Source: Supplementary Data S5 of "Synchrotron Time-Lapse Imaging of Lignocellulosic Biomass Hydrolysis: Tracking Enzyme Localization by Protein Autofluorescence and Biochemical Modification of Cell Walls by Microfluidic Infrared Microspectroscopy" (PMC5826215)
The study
The authors put 16 µm cross-sections of maize stem (genotype F2; fixed, paraffin-embedded, dewaxed, treated with amylase and protease) in a commercial fungal cellulase preparation (Celluclast) at room temperature, and image enzyme and cell walls without any labelling.

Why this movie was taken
It is the higher-magnification (40×) view of the region below the rind, with parenchyma cells and sclerenchyma of a vascular bundle. Full-field fluorescence, excitation 275 nm. Enzyme protein emission (327–353 nm) is in red and green; emission of wall phenolic compounds (420–480 nm) is in blue. So blue is cell wall alone, yellow is enzyme alone, white is both together. Single panel, 292 × 292 µm. The printed clock runs from 10 to 72 min; the methods give one image about every 6 min, and the file contains repeated frames.

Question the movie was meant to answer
Where is the enzyme relative to the walls of different cells and along individual walls, and do enzyme distribution and walls change over time?

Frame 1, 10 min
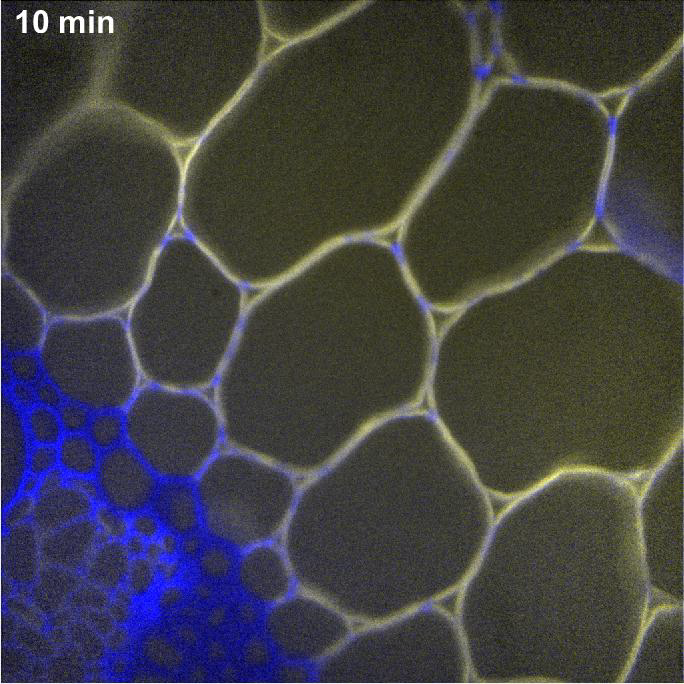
This dead, cleared maize stem section keeps only its walls: wide, thin-walled parenchyma cells meeting at corner intercellular spaces, beside a vascular bundle sheathed in small, thick-walled sclerenchyma. These walls are cellulose microfibrils in a matrix of arabinoxylan, phenolic acids and, where lignified, lignin. Celluclast is a mixture of cellulases that must diffuse in, bind cellulose and cut it to soluble sugars; lignin and cross-linking phenolics are known to block access and can also hold enzyme unproductively. The experiment tests which walls the enzyme reaches, using its own protein fluorescence (mostly tryptophan) against wall phenolic fluorescence.

By 10 min the enzyme fills the lumens as a diffuse pool and is already concentrated on the parenchyma walls, most strongly in the large cells away from the bundle. Sclerenchyma walls show phenolic signal almost alone, so they have probably bound little enzyme, although their intense phenolic emission could hide a weak enzyme signal. Parenchyma bordering the sheath is intermediate, and the thin-walled cells inside the bundle, probably phloem, show faint mixed signal. Even single parenchyma walls are uneven: short phenolic-dominated stretches, often near cell corners, interrupt the enzyme-rich wall, suggesting local recalcitrance. The walls are continuous, with no visible breakdown yet.

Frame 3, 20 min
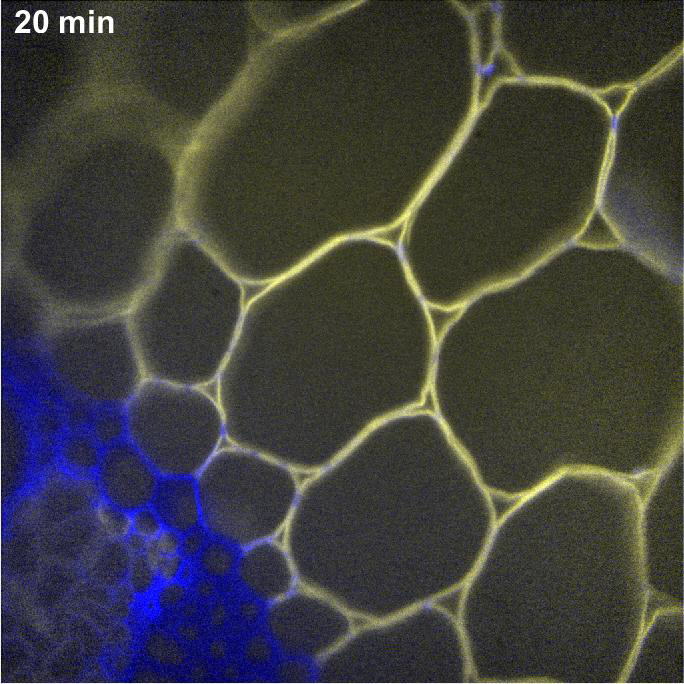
Cellulase keeps loading onto the parenchyma walls, whose signal shifts from mixed enzyme and phenolic to mostly enzyme, progressively through 15 and 20 min, while the lumen pool changes little. The enzyme is therefore probably still binding cellulose as it penetrates the wall. Falling phenolic emission may add to the shift, through phenolics released with the matrix or bleaching under UV.

Most of the phenolic-dominated stretches near cell corners shrink or become enzyme-rich, and only a few persist. This weakens my earlier reading of local recalcitrance: many were probably just slower to load. Parenchyma next to the sheath still lags on its sheath-facing walls, and the sclerenchyma remains phenolic-dominated. A small cluster of cells just inside the sheath gains some enzyme signal, so enzyme does reach the bundle interior.

No parenchyma wall in focus has broken. The walls that blur beside and above the bundle have left focus, perhaps as the section lifts or swells, so their broadening is not evidence of digestion.

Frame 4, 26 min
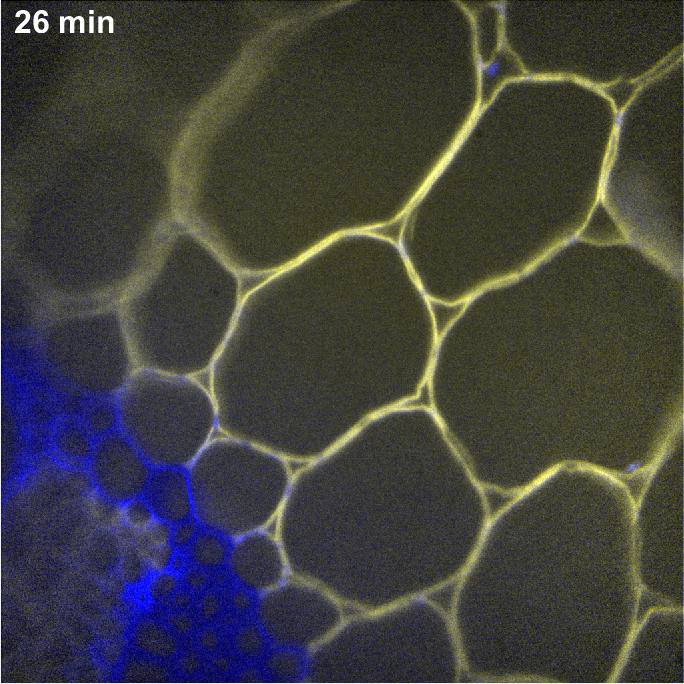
Enzyme loading on the in-focus parenchyma has levelled off: wall-bound signal, about a third higher at 20 min than at 10 min, falls slightly by 26 min, so the most accessible cellulose surfaces are probably close to occupied and binding no longer outpaces release. The laggards still change, as several phenolic-dominated corner patches fade. Where parenchyma abuts sclerenchyma the shared wall stays phenolic-dominated although enzyme fills the adjoining lumens, so lignin-restricted access is more likely than limited supply, with the masking caveat still standing.

The first parenchyma wall now breaks. At a corner far from the bundle, the single wall closing the intercellular space, whole at 20 min, ends in two free tips while its neighbours stay sharp, so defocus cannot explain it. The double wall running outward from this corner splits into two strands.

Inside the bundle the thin-walled network, probably phloem, has become very faint, though blur may contribute. In miscanthus, thin unlignified phloem is degraded by Celluclast in under 30 min (PMC5736606). The tissue shifts by about 5 µm and the parenchyma above the bundle blurs further, supporting lifting or deformation.

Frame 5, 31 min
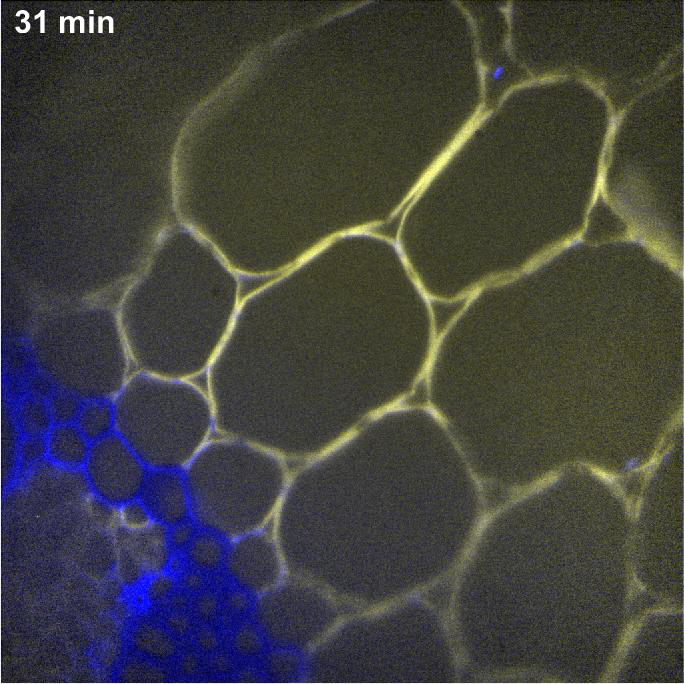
Cellulases are now visibly removing walls. Enzyme bound to the parenchyma away from the sheath drops by about a quarter, while the lumen pool rises slightly, as expected if enzyme leaves with dissolving cellulose. The long curved wall above the bundle returns to focus, enzyme-rich, and nearby sheath sharpens, yet the walls of the neighbouring cells that joined it have not come back. Earlier blurring there therefore probably concealed real loss, although freed walls could also have lifted away. The corner that opened at 26 min has lost its closing wall, and at the next corner a small wall has vanished, leaving its phenolic-rich patch loose in the space.

Inside the bundle, beside sclerenchyma now in focus, most of the thin-walled network, probably phloem, is gone. A small cluster and one thin-walled cell with a distinct enzyme-rich rim persist against the sheath, whose own walls stay phenolic-dominated. That contrast favours wall composition over distance as the barrier, though masking remains possible.

The lower parenchyma softens, and its dimming could still be defocus. At the base of one long shared wall, adjoining strands part, either through loosening adhesion or a tilted view.

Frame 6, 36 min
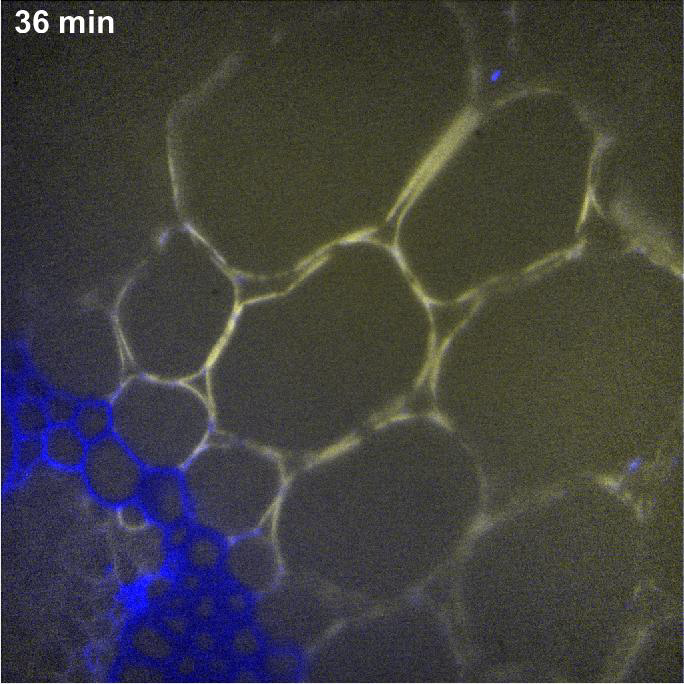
Wall breakdown, local until now, spreads through the whole parenchyma: enzyme-rich walls thin, split into paired strands and develop gaps. Several gaps interrupt walls whose neighbouring segments stay sharp, so defocus alone is an unlikely cause, although it may explain some of the fading in the lower tissue. Cellulases have probably removed enough cellulose to weaken the walls and the adhesion between adjoining cells. At the base of the long shared wall the corner space lengthens as its strands part, favouring loosening over a tilted view. The broadening long wall itself could be fraying or turning face-on.

Wall-bound enzyme falls by about half in five minutes, while the lumen pool stands some 10–15% above its 20 min level, as expected if bound enzyme leaves with its substrate. Remaining walls regain relatively more phenolic signal, especially at corners, restoring some support for local recalcitrance. The parenchyma ring beside the sheath remains more continuous, except for one ring cell whose outer walls are nearly gone, and the phenolic-dominated sclerenchyma keeps its shape. The earlier loading plateau therefore probably concealed ongoing hydrolysis.

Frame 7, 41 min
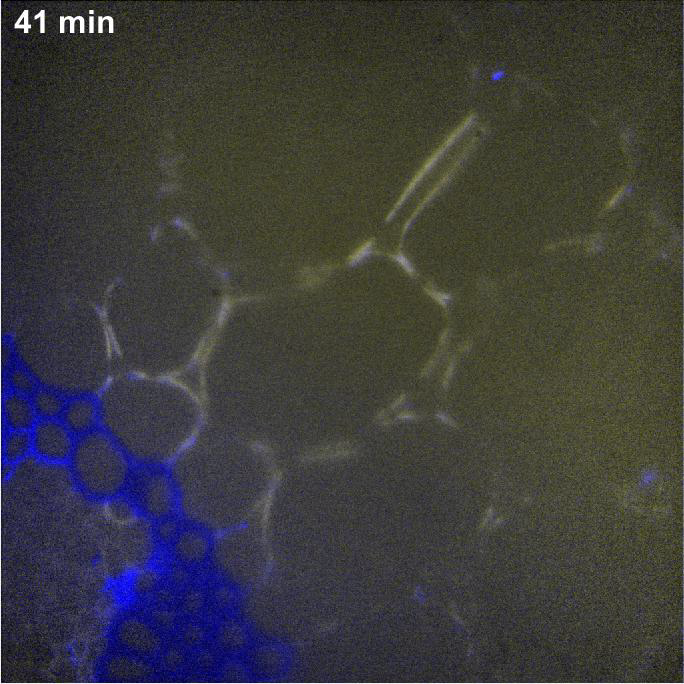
The parenchyma network completes its collapse into fragments: enzyme bound to its walls drops to about a third in five minutes. Several walls of the large cells are gone while neighbouring pieces stay sharp, so hydrolysis explains this better than defocus, though defocus may exaggerate losses in the outer tissue. The pieces also move apart: the sheath and outer parenchyma shift in opposite directions, as expected once walls no longer carry load.

The broad wall I could not interpret at 36 min now appears as two parallel strands 8–9 µm apart, so it was probably two cells' walls separating along their shared middle layer.

Surviving segments, many at corners, show more mixed or phenolic signal, consistent with enzyme leaving as its cellulose is consumed and recalcitrant wall remaining. Most parenchyma touching the sheath lasts longest but is now breaking too, and a phenolic-rich stub stays anchored to the sclerenchyma. The thin-walled cell inside the sheath loses much of its enzyme rim. Sclerenchyma remains intact.

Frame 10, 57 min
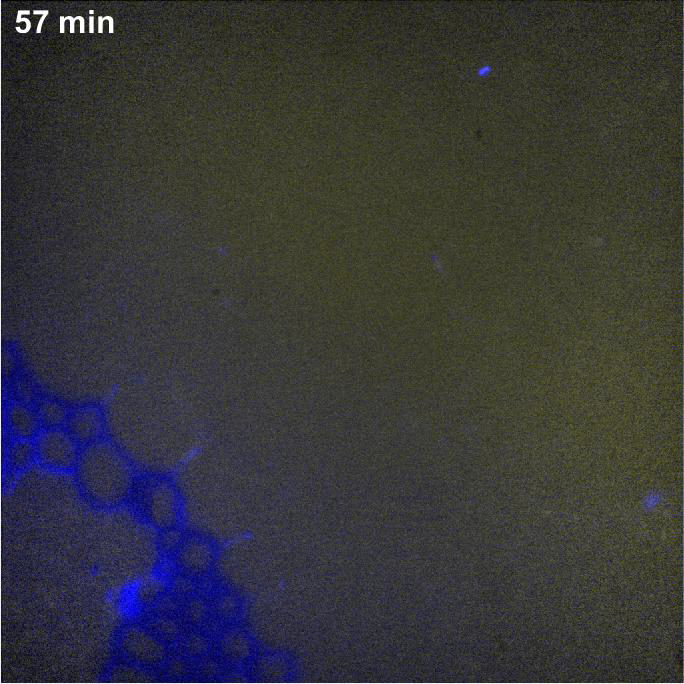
The cellulases finish dismantling the parenchyma, leaving the bundle sheath standing alone. Walls of the large cells go first: by 46 min they are mostly faint scraps, and one of the two separated strands has swung free of its neighbours. A few corner pieces and the parenchyma ring touching the sheath last until about 52 min, then fade. The thin-walled cell inside the sheath also disappears. Sclerenchyma stays recognisable throughout, so defocus cannot explain the loss, though some freed fragments may have drifted away.

Corners were therefore mostly delayed rather than resistant, which tempers my recalcitrance reading. What survives are short phenolic-rich stubs anchored to the sclerenchyma, one of them the part of the ring wall that was already phenolic-rich at 41 min. Lignin or cross-linked phenolics probably extend a little way from the sheath and protect them.

The diffuse enzyme pool persists, so accessible substrate, not enzyme, has probably run out. Sclerenchyma phenolic signal dims slightly, through bleaching, focus or limited matrix loss.

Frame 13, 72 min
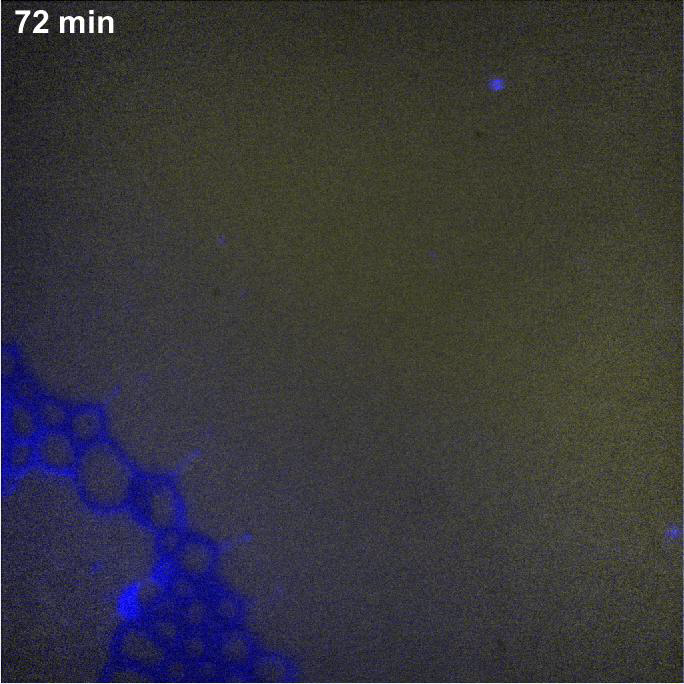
Hydrolysis has nearly run its course: the accessible parenchyma is gone, and only the lignified sheath and its stubs remain. Over 15 minutes the sclerenchyma keeps its outline and its phenolic signal shows no clear further dimming, a sharp contrast with the parenchyma's collapse within minutes.

The stubs are not fully resistant. The middle one, which carried enzyme until about 52 min, thins and loses about a third of its phenolic signal, while the lower one, with no visible enzyme since 41 min, loses less and keeps its length. Slow attack where enzyme can bind is probable, though bleaching or slight bending out of focus could contribute. My earlier description of the stubs as protected should read as partly protected.

The diffuse enzyme pool fills the former parenchyma and the sclerenchyma lumens, yet the sclerenchyma walls between them show less enzyme signal than the lumens. Enzyme reaches these walls but probably does not accumulate in them; absorption of UV by lignin could exaggerate the deficit. A few free phenolic-rich particles drift, so some residue escapes digestion.

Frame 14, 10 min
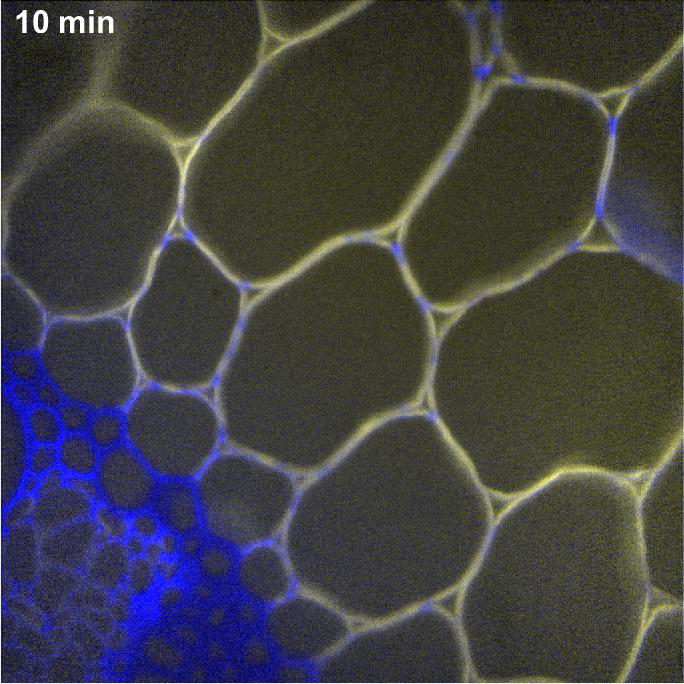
The walls have not regrown: the clock is back at 10 min, so the recording has restarted and this is the intact tissue again. Set against the 72 min endpoint, it shows which walls the cellulases spared. The thick sclerenchyma sheath is the main survivor, dimmer but with many of the same cells recognisable, while the parenchyma and almost the whole thin-walled network inside the bundle, probably phloem, have been digested.

The surviving stubs match sheath-anchored ends of parenchyma walls that were already phenolic-rich and enzyme-poor at 10 min, consistent with local lignification or cross-linking limiting access. Phenolic signal alone does not predict survival, however. Phenolic-dominated patches at outer corners were lost, as were several small phenolic-bright cells lining the sheath's inner face, where one bright clump remains. I should therefore not have called the sclerenchyma-side tissue uniformly intact; wall thickness, lignin content and phenolic chemistry probably matter together.

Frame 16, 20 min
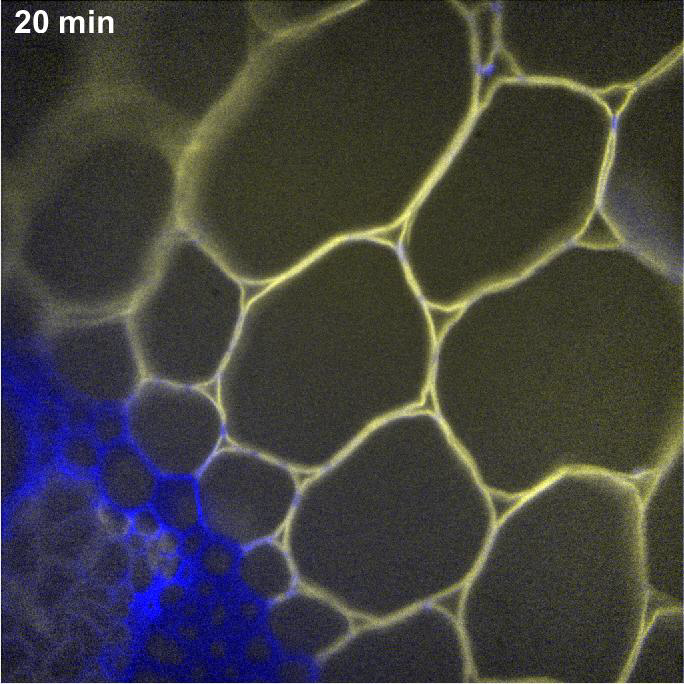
This is the replay of the first loading phase, not a second experiment, so it confirms the course already described: cellulase accumulates progressively on parenchyma walls while they stay continuous. Knowing the outcome, early loading is only a partial guide to fate. Most parenchyma beside the sheath loads more slowly and lasts longer, and the phenolic-dominated sclerenchyma survives. Yet the thin-walled network inside the bundle, probably phloem, carries only faint mixed signal here and is among the first tissue lost, as are the cells flanking the bundle where the walls blur. Thin or unlignified walls may need little bound enzyme to fail. The small cells just inside the sheath that gain enzyme lie in a region later largely digested, so that gain probably marked productive binding.

Phenolic patches at outer corners mostly shrink by 15 min, and few remain at 20 min, consistent with delayed access rather than lasting resistance.

Some walls between large cells resolve into paired enzyme-rich lines by 20 min. Enzyme may be loading each cell's wall on either side of a middle layer that binds less, or that layer may already be loosening, though sharper focus could reveal the same pairing.

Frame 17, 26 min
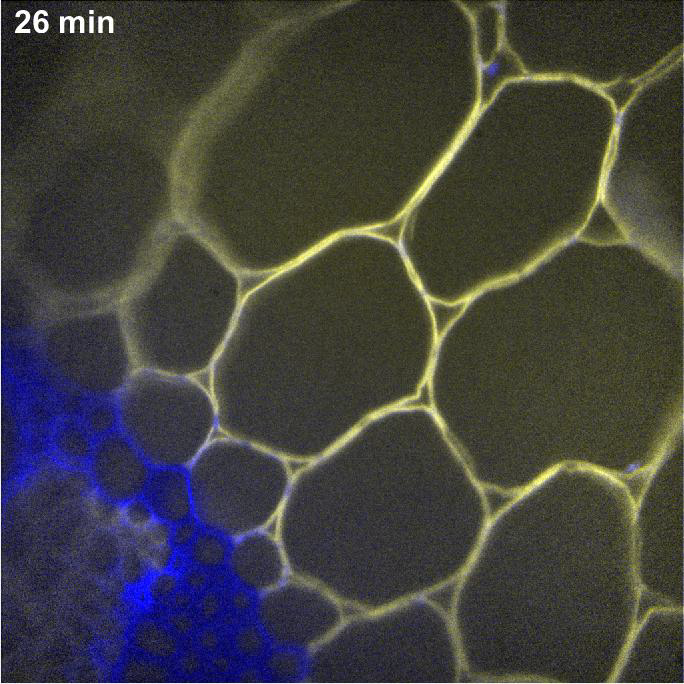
Cellulases have nearly finished loading the accessible parenchyma walls, most of which stay continuous, but the first failure is already here. The single wall closing one outer corner space, intact at 20 min, now has two free ends beside sharp neighbours. Parenchyma walls have also lost about a quarter of their phenolic signal since 10 min, against under a tenth in the part of the sheath that stays in focus. Bleaching alone is thus unlikely, and wall matrix is probably leaving from walls that still look whole.

The remaining enzyme gain is at the slow sites. Several phenolic-dominated corner patches fade, and the outward-facing walls of the parenchyma ring turn more enzyme-rich. A small patch between two ring cells persists, and walls shared with sclerenchyma stay phenolic-dominated, matching where stubs later survive.

Most paired lines between large cells stay close, as expected if enzyme loads on either side of a middle layer, but beyond the broken corner the two lines separate clearly, suggesting that adhesion is failing there. Inside the bundle the thin-walled network, probably phloem, is nearly lost to view. The remaining network shifts and turns slightly but stays connected.

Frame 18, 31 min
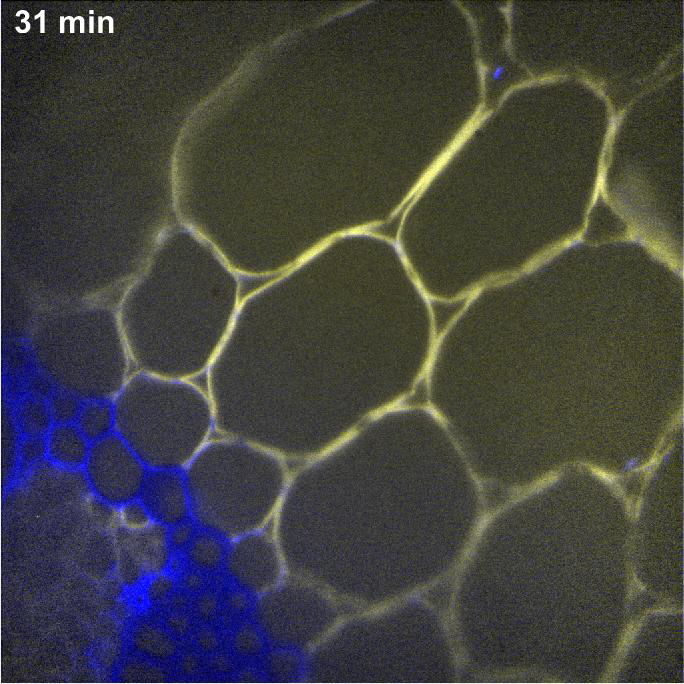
The cellulases extend the break first seen at 26 min into wall loss at several sites. The corner that opened then has lost its closing wall, and the walls of cells flanking the bundle are missing beside a sharply focused neighbour and sheath, so focus alone cannot explain their absence, though loosened walls could have lifted away. At another corner a small wall dissolves and leaves its phenolic-rich patch free. In the bundle the network of probable phloem is gone while the adjacent sclerenchyma is unchanged.

Adhesion fails too. At the corner between three large cells, the strands diverge along the long shared wall, lengthening the space, and one strand is nearly severed where it meets the corner. Early failure along the middle layer is likely, as cellulases and any side activities in Celluclast loosen the matrix, although focus through a slanted wall could contribute.

Many of the walls that dim most are single walls facing corner spaces, such as the floor of the outer corner, which fades beside sharp segments. Each is one cell's wall, probably open to enzyme on both faces, so it should lose cellulose early. The central large cells stay connected.

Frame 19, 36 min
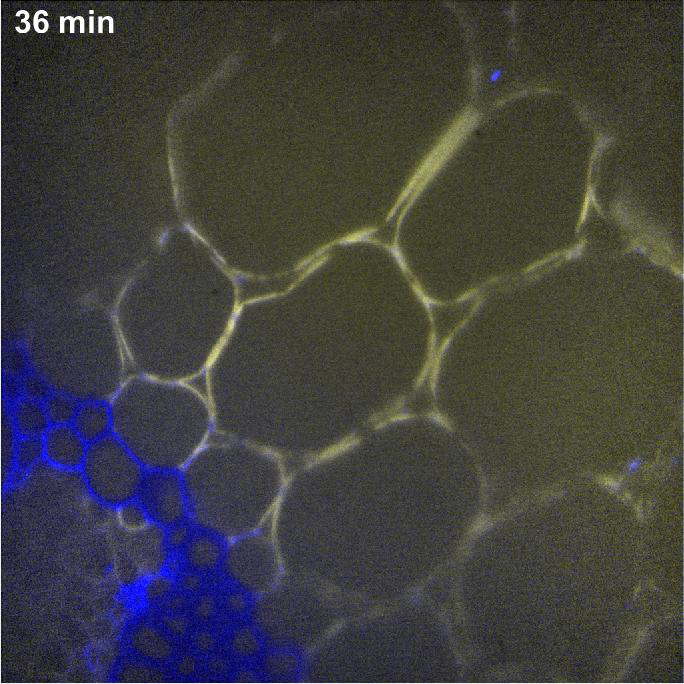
Cellulose loss, until now scattered, passes a mechanical threshold across the central network: walls fail at many discrete sites while neighbouring segments stay sharp and enzyme-rich. Many breaks lie where a single cell's wall lines a corner space. The outer corner loses its floor and opens at its side, and one strand of the long shared wall now ends freely beside its corner. This supports early failure of thin walls exposed on both faces, but does not make it a rule: one large corner space keeps all its sides, dimmer, while the double wall beside it breaks mid-length.

Adhesion fails as well. The long wall broadens and becomes streaked, and the corner space I followed at 31 min opens further at its base. The outermost large cell also draws inward by several micrometres relative to the bundle, so the network is probably slackening and releasing stress left in the dead tissue, since turgor is absent. The ring parenchyma stays largely connected, apart from one cell whose outer walls are nearly gone, and the sclerenchyma is unchanged.

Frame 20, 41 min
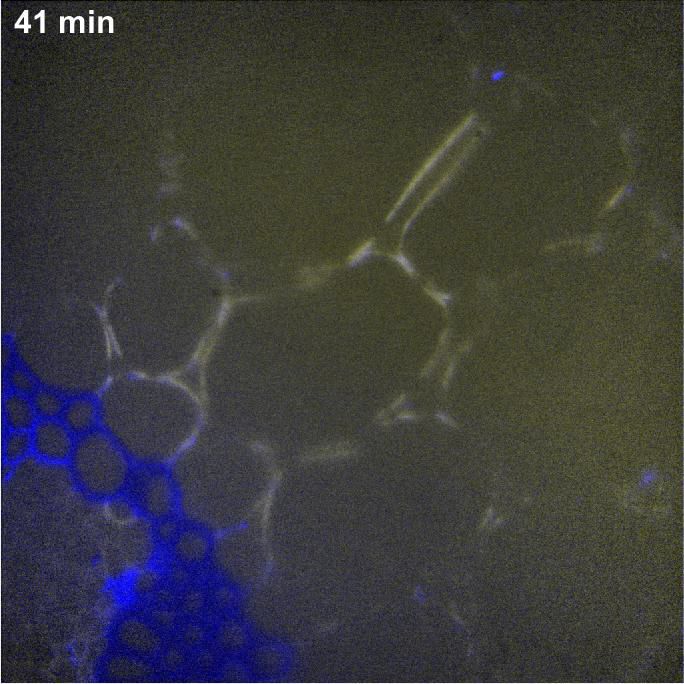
The cellulases now turn local breaks into loss of the network, and the ring parenchyma shows where the attack stops. The wall between two ring cells parts where its composition changes: the enzyme-bearing outer stretch is lost, while the phenolic-dominated stretch remains on the sheath as a free-ended stub with no visible enzyme. Phenolic cross-links or lignin probably set that boundary. The outward wall of these two cells persists as a curved, enzyme-bearing strand, but it has lost its link to the stub and to the next ring cell, whose own outer wall has opened a gap. The ring therefore no longer works as one unit.

Adhesion can fail before a wall is consumed: the long wall is now two parallel strands, 8–9 µm apart and still enzyme-bearing, though two edges of a tilted wall could look similar. At its base one strand ends freely and the other has thinned to a thread. Most walls facing the large corner space are gone, again favouring early loss of single walls.

The sheath and outermost fragments move apart, reversing the inward draw at 36 min, so recoil or drift of uncoupled pieces now seems likelier than simple slackening.

